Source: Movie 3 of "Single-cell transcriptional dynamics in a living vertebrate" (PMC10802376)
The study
The authors build transgenic zebrafish, light sheet microscopy and image analysis to measure transcription of the segmentation clock gene her1 in single cells of living embryos, using MS2-MCP labelling of nascent mRNA. This requires following each nucleus through moving, dense tissue.

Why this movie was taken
It displays the output of the nuclear tracking step. Embryos carry h2b-mScarlet to mark nuclei (the line also has her1-MS2 and MCP-mNeonGreen, not displayed here). Nuclei were segmented and tracked in 3D by computer; each is false-coloured by the label the tracking algorithm gave it, so colour means track identity, not gene expression or cell type. Skin nuclei were removed computationally. Single panel, a rotating 3D rendering, so the viewpoint changes; it opens with a text card. The imaged region covers somites, presomitic mesoderm and tailbud. Stacks were taken every 1 min at 28 °C, from about the 15 somite stage; about 10% of time points were lost and removed. Clock in minutes; scale bar 100 µm.

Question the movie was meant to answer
How consistently does the algorithm keep each nucleus's label over time as the tissue moves and changes shape?

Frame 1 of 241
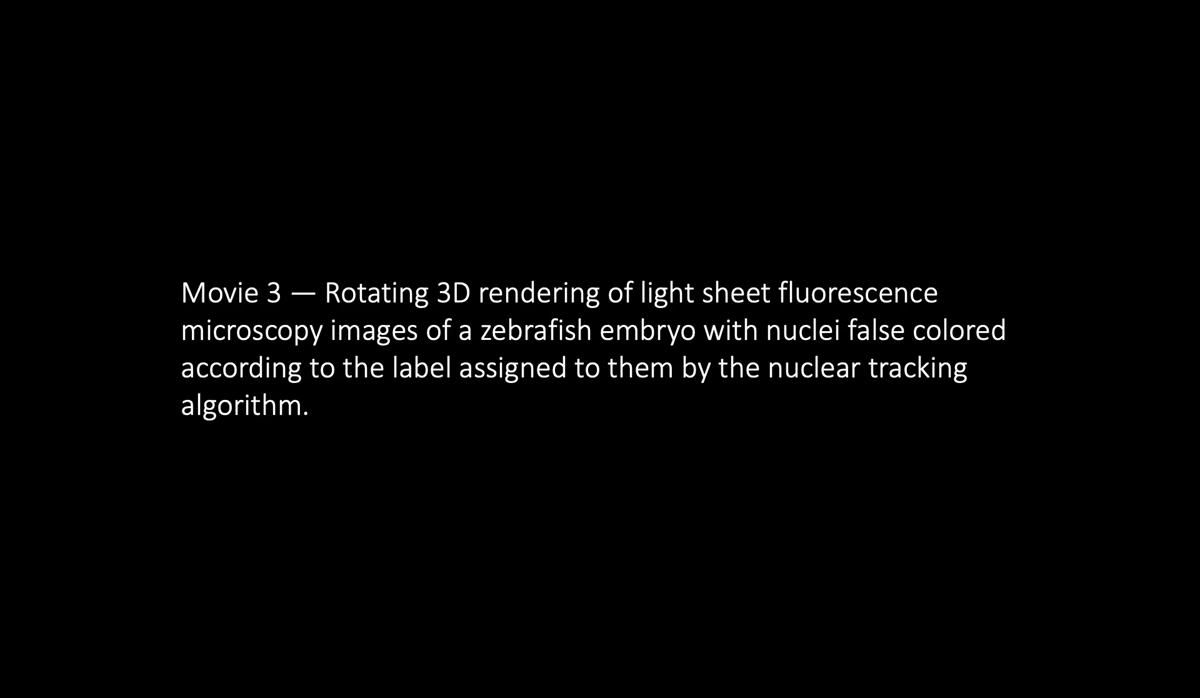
The zebrafish tail at about the 15-somite stage is a body axis still under construction. The presomitic mesoderm (PSM) lies on either side of the notochord and neural tube, between the tailbud and the forming somites, the blocks that later make muscle and vertebrae. Tailbud progenitors are often said to feed it, but other work on embryos past the 16-somite stage finds that the PSM lengthens mainly by converging and compacting, with little growth, while tailbud neuromesodermal progenitors contribute late [PMC7612712]. From other work, a new somite pair forms about every 30 min at 28 °C, timed by a clock in which Her1 and Her7 proteins repress their own genes after a delay. Delta-Notch signalling keeps neighbours in step, while falling posterior Wnt and FGF slow and then stop the oscillations in the anterior PSM.

Each oscillator is a single cell, so reading her1 transcription over several cycles means following one nucleus while cells mix, divide and are displaced by elongation. The H2B-mScarlet histone fusion marks chromatin, making each nucleus trackable. The test here is whether a nucleus keeps its identity; her1 activity itself is not displayed. Crowding, fast neighbour exchange and mitosis, when one nucleus becomes two, are the likeliest places for tracks to fail.

This frame holds only the title card, so the embryo's state cannot yet be judged; the starting stage comes from the background.

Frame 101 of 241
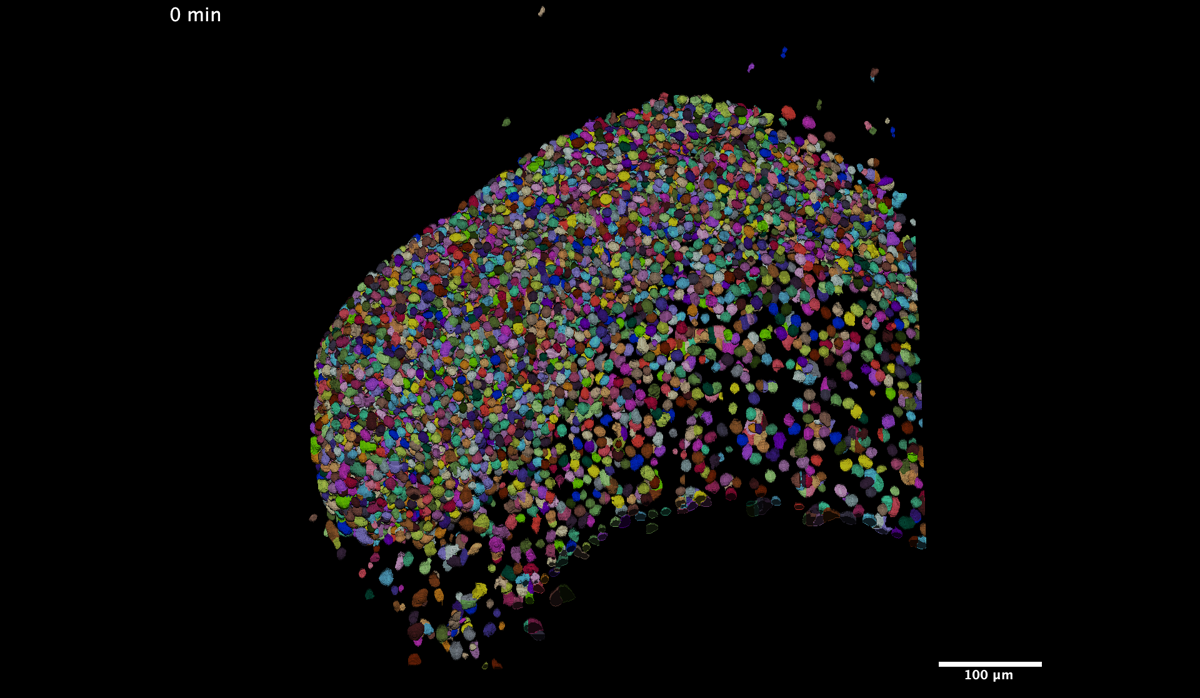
The first time point shows the posterior body as a continuous, curved mass of several thousand nuclei, wrapped around a concave gap that is probably the space occupied by the yolk. The blunt, densely packed end is probably the tailbud, with the axis running toward the straight cut edge where the imaged volume ends. Nuclei about 10 µm across almost touch in the dense tissue, as expected for small progenitor and mesoderm cells whose nuclei fill much of the cell. A sparser population lies on the yolk side; some larger, incomplete outlines there could be yolk syncytial nuclei or leftover skin.

Somite boundaries cannot be picked out here, because only nuclei are shown and the labels carry no fate information. Neighbouring nuclei mostly carry distinct labels, so the segmentation separates them even where they are crowded. The clock still reads 0 min, so neither cell movement nor label persistence can be judged yet.

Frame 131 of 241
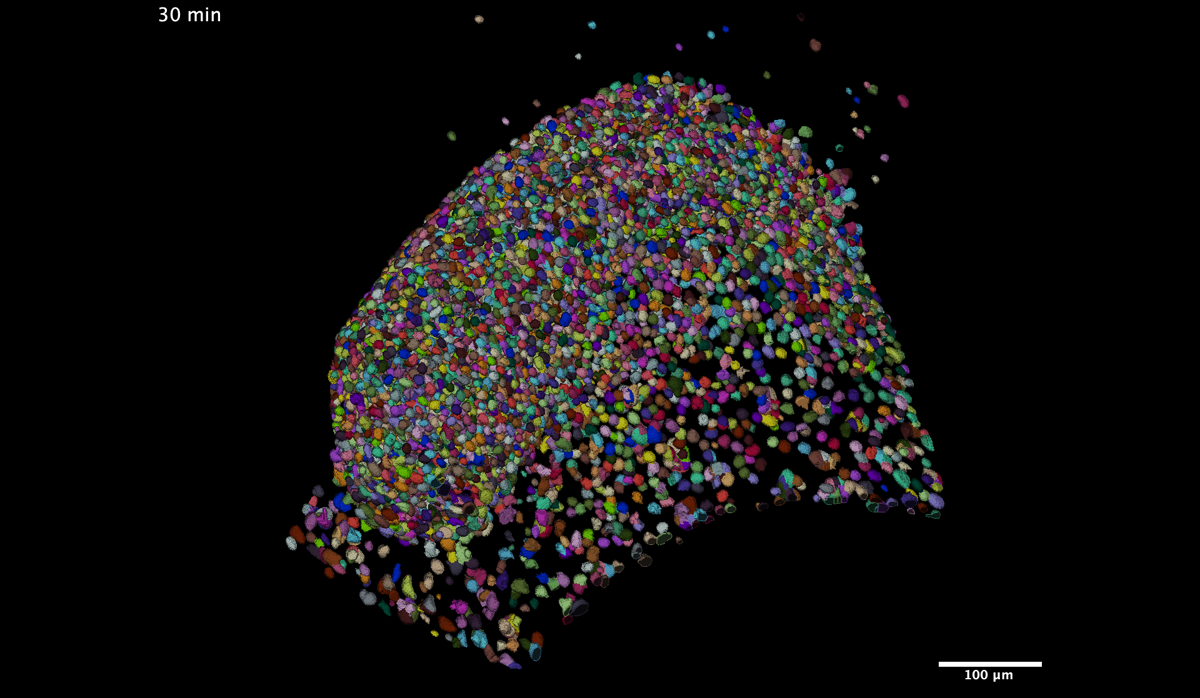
The posterior body probably changes little over these 30 min, about the time one somite pair takes to form at 28 °C. Its dense end comes to look like a rounded lobe set off from the sparse layer beneath it, but a fixed-view rendering of the same embryo (Supplemental Movie 2) shows nearly the same broad tail at 0 and 30 min. The turning viewpoint, not a tailbud bulging over the yolk, therefore makes most of the lobe. No somite boundary or clear division can be made out.

In the dense tissue most visible nuclei keep their labels from minute to minute: about 70–75% of label patches have a same-label match at the expected place a minute later, against 2–3% by chance. About a quarter of those present at 0 min can be followed for the full 30 min, a lower limit because the turning view and neighbours hide nuclei. Large bodies in the yolk-side layer persist as patchworks of several changing labels. They are probably big, polyploid yolk syncytial nuclei, or tight clusters of them, split by a segmentation suited to smaller nuclei. This strengthens the earlier suggestion about that layer. Small bright specks outside the tissue also keep their labels, but they may not be cells.

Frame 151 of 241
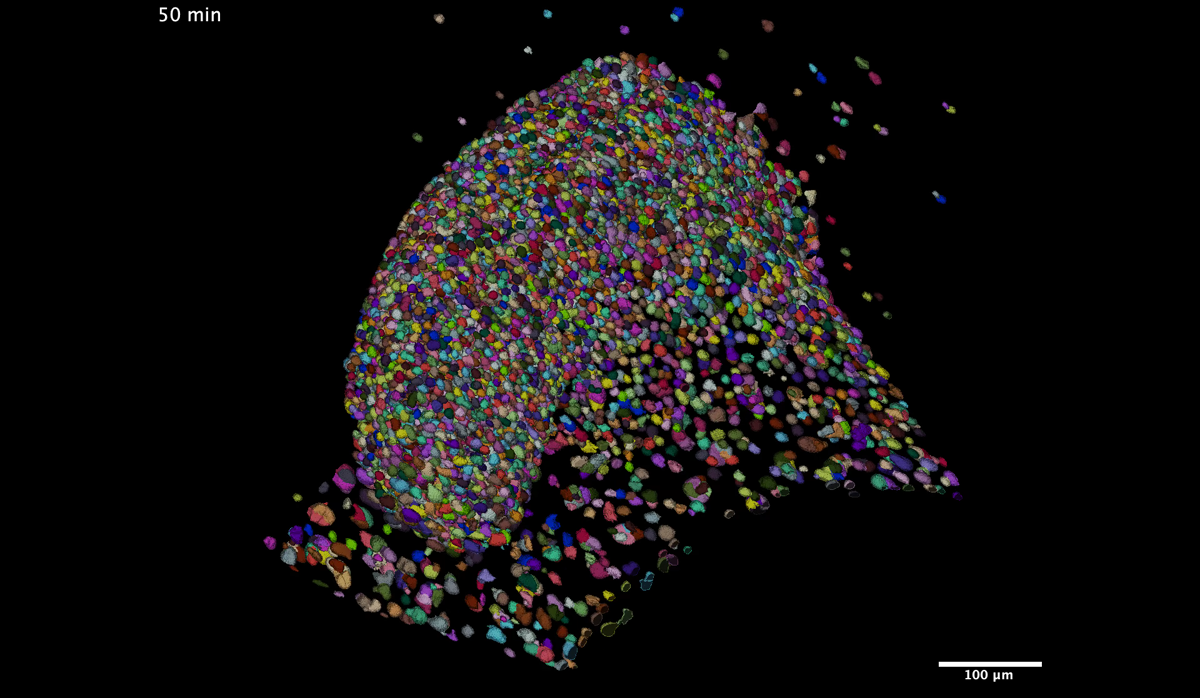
The tailbud is at most beginning to separate from the yolk-side layer. Its apparent change from a broad bulge to a finger-like lobe over 20 min is mostly the turning view: the same embryo seen from a fixed side (Supplemental Movie 2) keeps a broad tail, with only a small notch opening between its ventral flank and the sparse nuclei over the yolk. In other zebrafish work, extension at these stages comes largely from tissue convergence and compaction with little growth [PMC7612712], which probably applies here.

Nuclei in the dense tissue still mostly keep their labels, with about 70% of label patches matched from one minute to the next. When the same stack is shown twice, at 46 and 47 min, only the view turns and the match rises to 87%, so hiding and outline changes cause part of the loss. Matching dips at single steps such as 43 min, as expected where a time point was removed.

The scattered specks beyond the dorsal surface keep their labels, but the unsegmented H2B images show them as small, very bright teardrops of similar shape and orientation, more like fluorescent beads or debris than nuclei. Several carry a small second label, always on the same side, suggesting an optical tail or double image. The large yolk-side bodies still change labels within minutes, consistent with faulty segmentation of probable yolk syncytial nuclei.

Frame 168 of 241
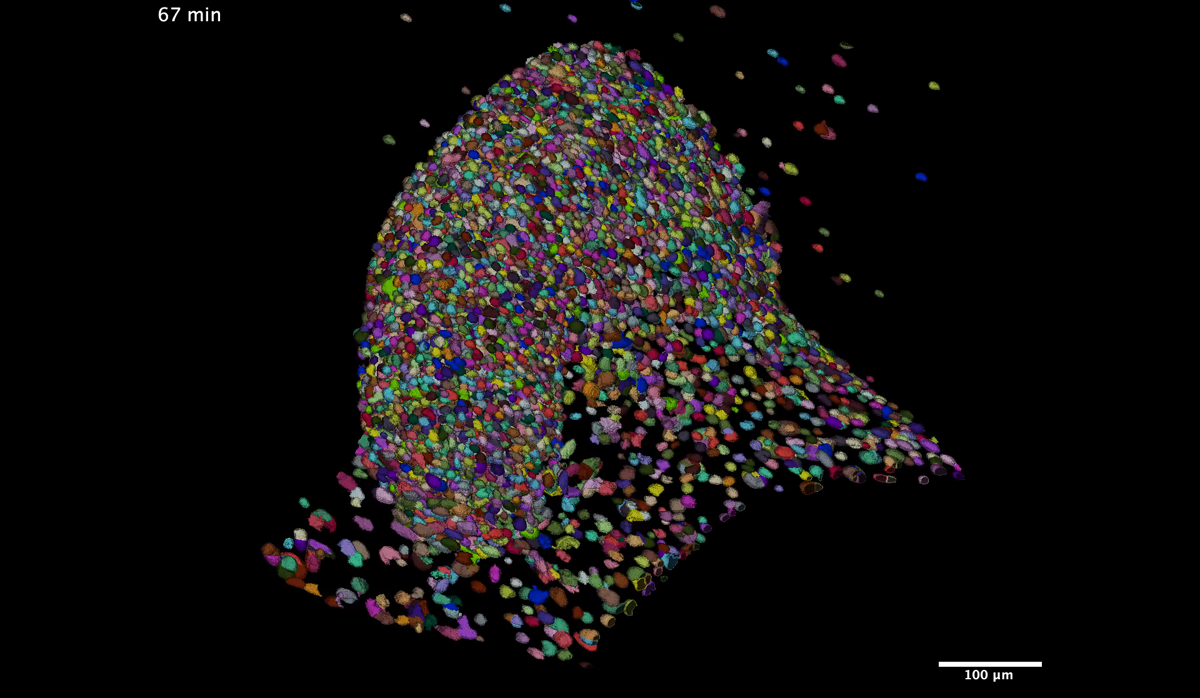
The tailbud continues to separate from the yolk. The recess between its ventral flank and the sparse yolk-side nuclei deepens over these 17 min, and a fixed-side view of the same embryo shows the notch opening too, so it is not only rotation. The sharper, narrower lobe is mostly the turning view. About two somite periods have passed since the first time point, at the rate known from other work, but no boundary or division can be identified.

Several specks beyond the dorsal surface that carried two labels each carry one by about 60 min. The lost patch was always the small one on the same side of its partner, so an optical tail or double image of a bright point dropping below detection explains it better than a split nucleus being rejoined. Because these objects are probably beads or debris, they say little about tracking of cells. One nearby close pair stays double and is probably two objects.

In dense tissue, label patches continue to match from minute to minute about 70% of the time, far above the 2% expected by chance. Probable yolk syncytial nuclei remain patchworks.

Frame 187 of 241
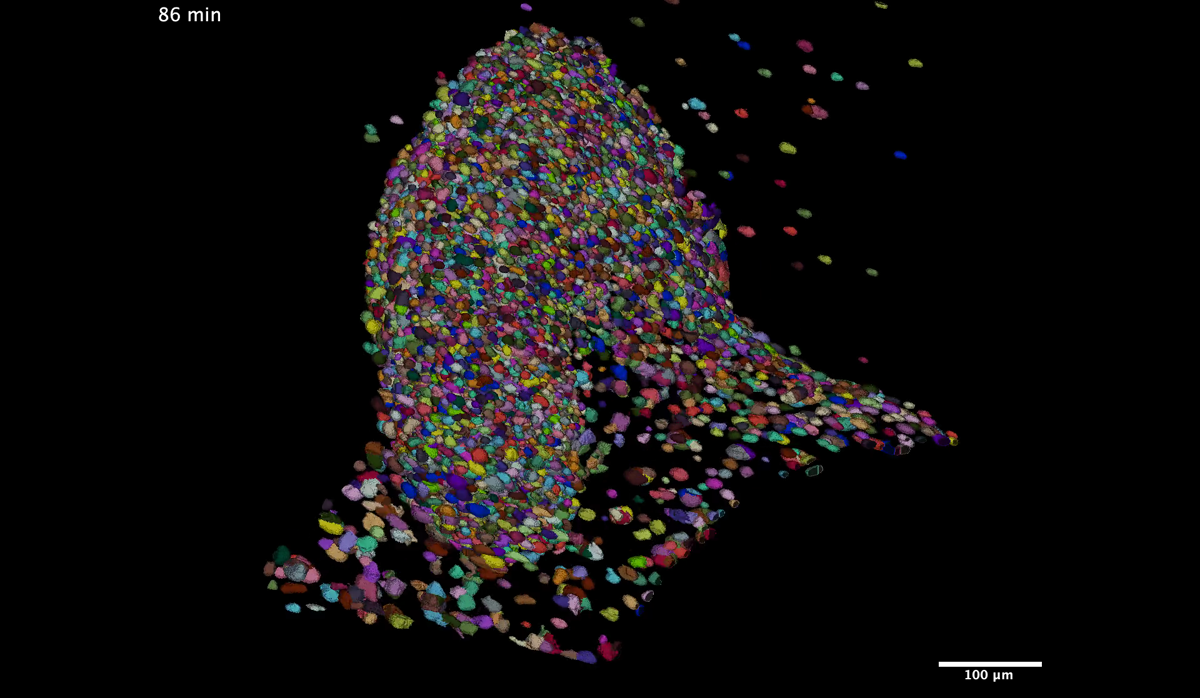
The tailbud keeps separating from the yolk: over these 19 min its lobe stands out further, with a wider, emptier recess between its ventral flank and the sparse yolk-side nuclei. The recess also widens when the same embryo is viewed from a fixed side, so a real space is opening, although the turning view exaggerates it and foreshortens the yolk-side sheet. Almost three somite periods should now have passed at the rate known from other work, yet nuclear labels alone show neither somite boundaries nor cell exchange.

Label persistence can be checked in the crowded tissue. One unusually large nucleus on the tailbud surface keeps a single label from about 76 to 86 min, although its size suggests a leftover superficial cell rather than mesoderm. Among the smaller, packed nuclei, about 70% of label patches match from one minute to the next, and more than a third of those visible at about 60 min are followed for 10 min. Matching falls below 60% for the single step to 84 min, as expected where a time point was removed. Probable yolk syncytial nuclei still show changing patches. Beyond the dorsal surface, two close neighbouring specks keep separate labels, an easy case for objects that are probably beads or debris.

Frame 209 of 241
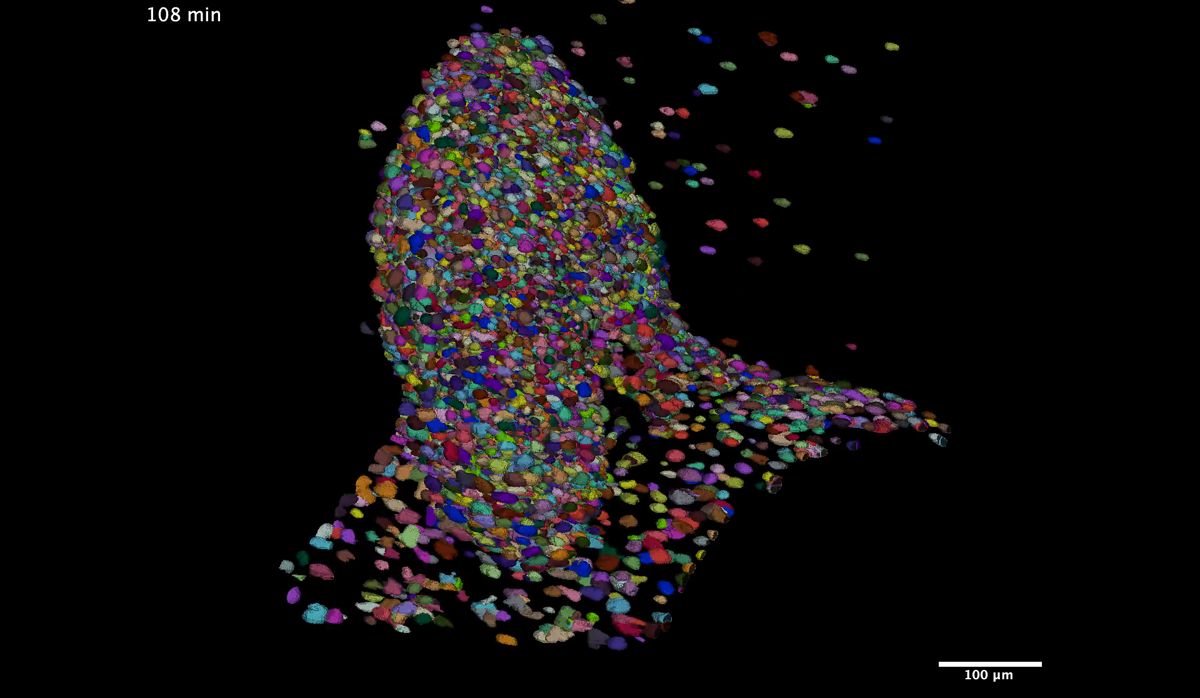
The tail continues to separate from the yolk, although rotation hides it here. Over these 22 min the trunk-side outline narrows, a shallow waist appears above the tailbud and the recess along its ventral flank closes to a slit. The closing is only the turning view: from a fixed side the same recess keeps widening between 86 and 108 min. The tissue is therefore still lifting clear while the viewpoint swings toward its end.

A long nucleus near the tailbud tip keeps one label from 86 to about 104 min among crowded neighbours. Its large, flattened shape suggests a surface cell, probably unremoved skin. It is not alone: about 70% of label patches in the dense tissue match from one minute to the next, and about a fifth of those visible at about 80 min are followed for 20 min, which chance matching does not produce. Some may be mesoderm, but without fate labels that is a guess.

Beyond the dorsal surface, a close pair of specks keeps two distinct labels, whereas a nearby clump changes its patches. Those specks are probably beads or debris. Many yolk-side nuclei are compact and singly labelled, so that layer probably mixes other cells with yolk syncytial nuclei.

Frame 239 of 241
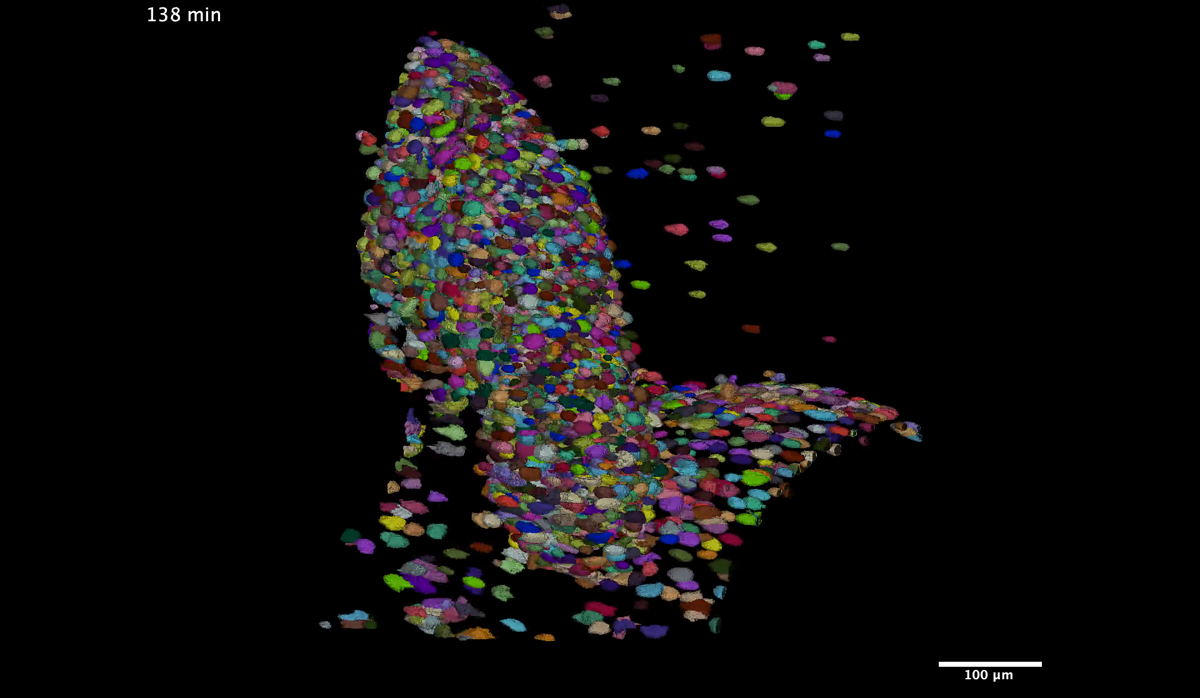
The tail is lifting off the yolk along its ventral side. In this view its end reads as a lobe joined to the trunk at its base, and from a fixed side of the same embryo the recess deepens by 138 min into an opening several tens of micrometres wide between the tail and the yolk-side nuclei, also visible in the unsegmented H2B images. The tailbud tip still sits close to the yolk-side layer, so the tail is not yet free along its whole length.

A second gap opens here beneath the newly exposed flank from about 123 min, crossed by a strand of nuclei that looks thin and broken by 138 min. This one is probably not a real space: the unsegmented H2B images at the same times and from nearly the same angle show dim, blurred tissue filling it. Nuclei on that far flank are therefore probably missed by segmentation or taken out with the skin.

One strand nucleus appears to keep its label from about 113 to 138 min, and most specks beyond the dorsal surface keep theirs. Two of them take a neighbour's label between about 120 and 136 min, so isolation does not guarantee continuity even for probable beads or debris. In the dense tissue about 70% of label patches still match from minute to minute. Four to five somite periods should have passed at the rate known from other work.

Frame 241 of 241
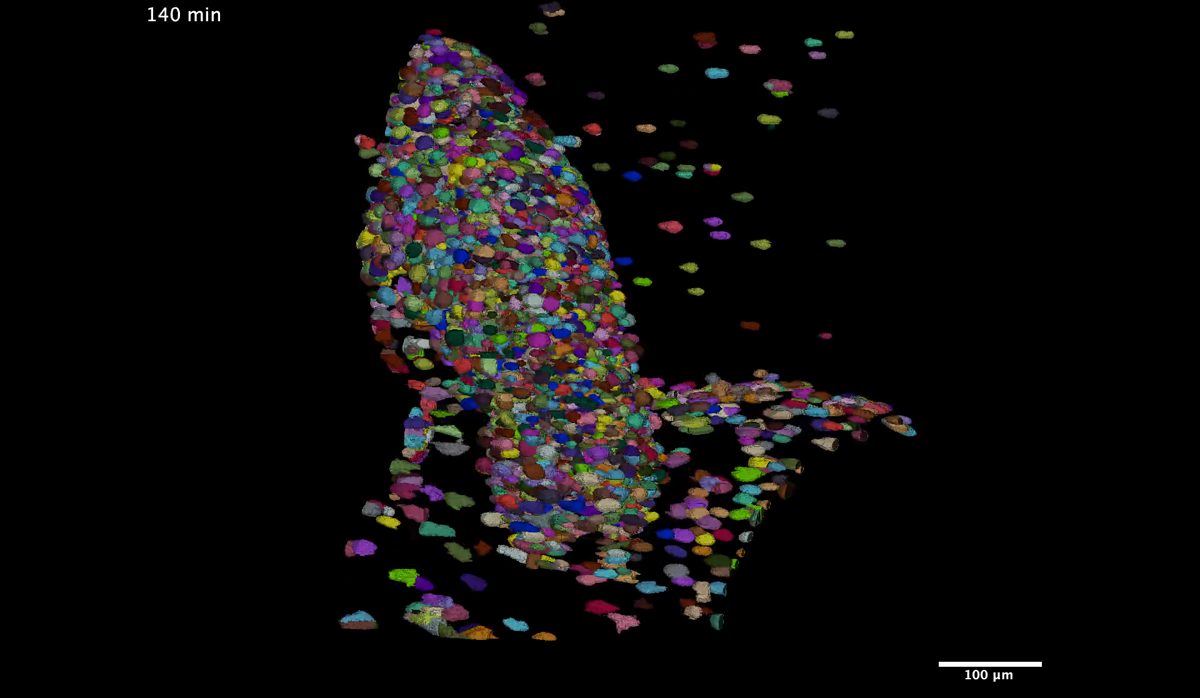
The tail bud and trunk barely change in 2 min, as expected for tissue that elongates over hours, so the sudden changes around them are not cell movement. Many nuclei between the trunk base and the yolk-side layer vanish within a minute or two, and one speck beyond the dorsal surface disappears by 139–140 min. In the unsegmented H2B images of the same embryo at these times the yolk-side layer stays full of nuclei, so detection or skin removal dropped them. The strand beneath the tail, broken at 138 min, refills with several nuclei by 139–140 min, so its break was missed detection rather than separating cells.

Tracking also becomes less steady. On the crowded flank several compact neighbouring nuclei keep both labels and arrangement, but overall only about 60% of label patches in dense tissue match from one minute to the next, down from about 70% for most of the movie. The loss affects dense tissue as well as the yolk-side layer, so it is probably a poorer stack or segmentation at the end rather than faster cell movement.

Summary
The zebrafish tail extends while the anterior PSM segments into somites. From other work, a delayed Her1/Her7 feedback clock sets a rhythm of about 30 min, Delta-Notch signalling keeps neighbours in step, falling posterior Wnt and FGF slow the clock, and at these stages the PSM lengthens mainly by convergence and compaction with little growth [PMC7612712]. This movie shows only where nuclei are and which track each was assigned to.

At 0–30 min the posterior body is a broad, dense mass over a sparser yolk-side layer. Its later narrowing into a lobe is mostly the turning view. Separation from the yolk is real: in a fixed-view rendering of the same embryo (Supplemental Movie 2) a ventral notch appears by about 50 min, widens steadily and is an opening several tens of micrometres wide by 138 min, even though it seems to close in this view at 86–108 min. The second gap, beneath the far flank from about 123 min, is probably missing nuclei, because unsegmented images show tissue there. Four to five somites should have formed, yet no boundary, division or cell exchange could be identified. At 138–140 min nuclei drop out in processing.

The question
Fairly consistently, though with visible failures. In dense tissue about 70% of visible label patches have a same-label match a minute later, against about 2% by chance. The ceiling is about 87%, measured when a stack is repeated and only the view turns (frames 147–148), so much of the shortfall is hiding and outline change. About 370 patches in dense tissue keep one label for at least 30 min, one her1 cycle, and about 50 for an hour or more; shuffled labels give none. These counts are lower limits. One large surface nucleus also kept its label from 86 to about 104 min (frames 187–209).

Failures: matching dips at single steps (43, 84 and 111 min), probably where time points were removed; large yolk-side bodies change patches; two specks take a neighbour's label between about 120 and 136 min; and at 138–140 min matching in dense tissue falls to about 60% (frames 239–241). Label colours are limited in number, only surface nuclei are visible and some are skin, so this is not an error rate for her1-expressing PSM cells.

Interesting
1. The yolk-side layer contains large bodies divided among several changing labels. Unsegmented images also show large bright bodies there. They may be polyploid yolk syncytial nuclei or clusters of them, mixed with ordinary cells. Moderate confidence. A yolk syncytial marker or yolk-injected dye would tell.

2. Nuclei on the exposed surface look larger at 108–140 min than at 30 min. The fixed view shows it too, with typical visible patch area up by about 40% from 30 to 138 min, so rotation is not the whole cause. Unsegmented images show large, bright nuclei scattered over the late surface, so skin escaping removal is the likeliest reason; merged segmentation could add to it. Moderate confidence. A periderm or epidermal reporter with nuclear volumes for the same tracks would tell.

3. Scattered objects well beyond the dorsal surface mostly keep their labels. In unsegmented images they are very bright, small teardrops of similar shape and orientation, which fits beads or debris in the mounting gel better than skin nuclei, although detached cells are possible. Moderate confidence. Checking whether they appear in embryos without h2b-mScarlet would settle it.

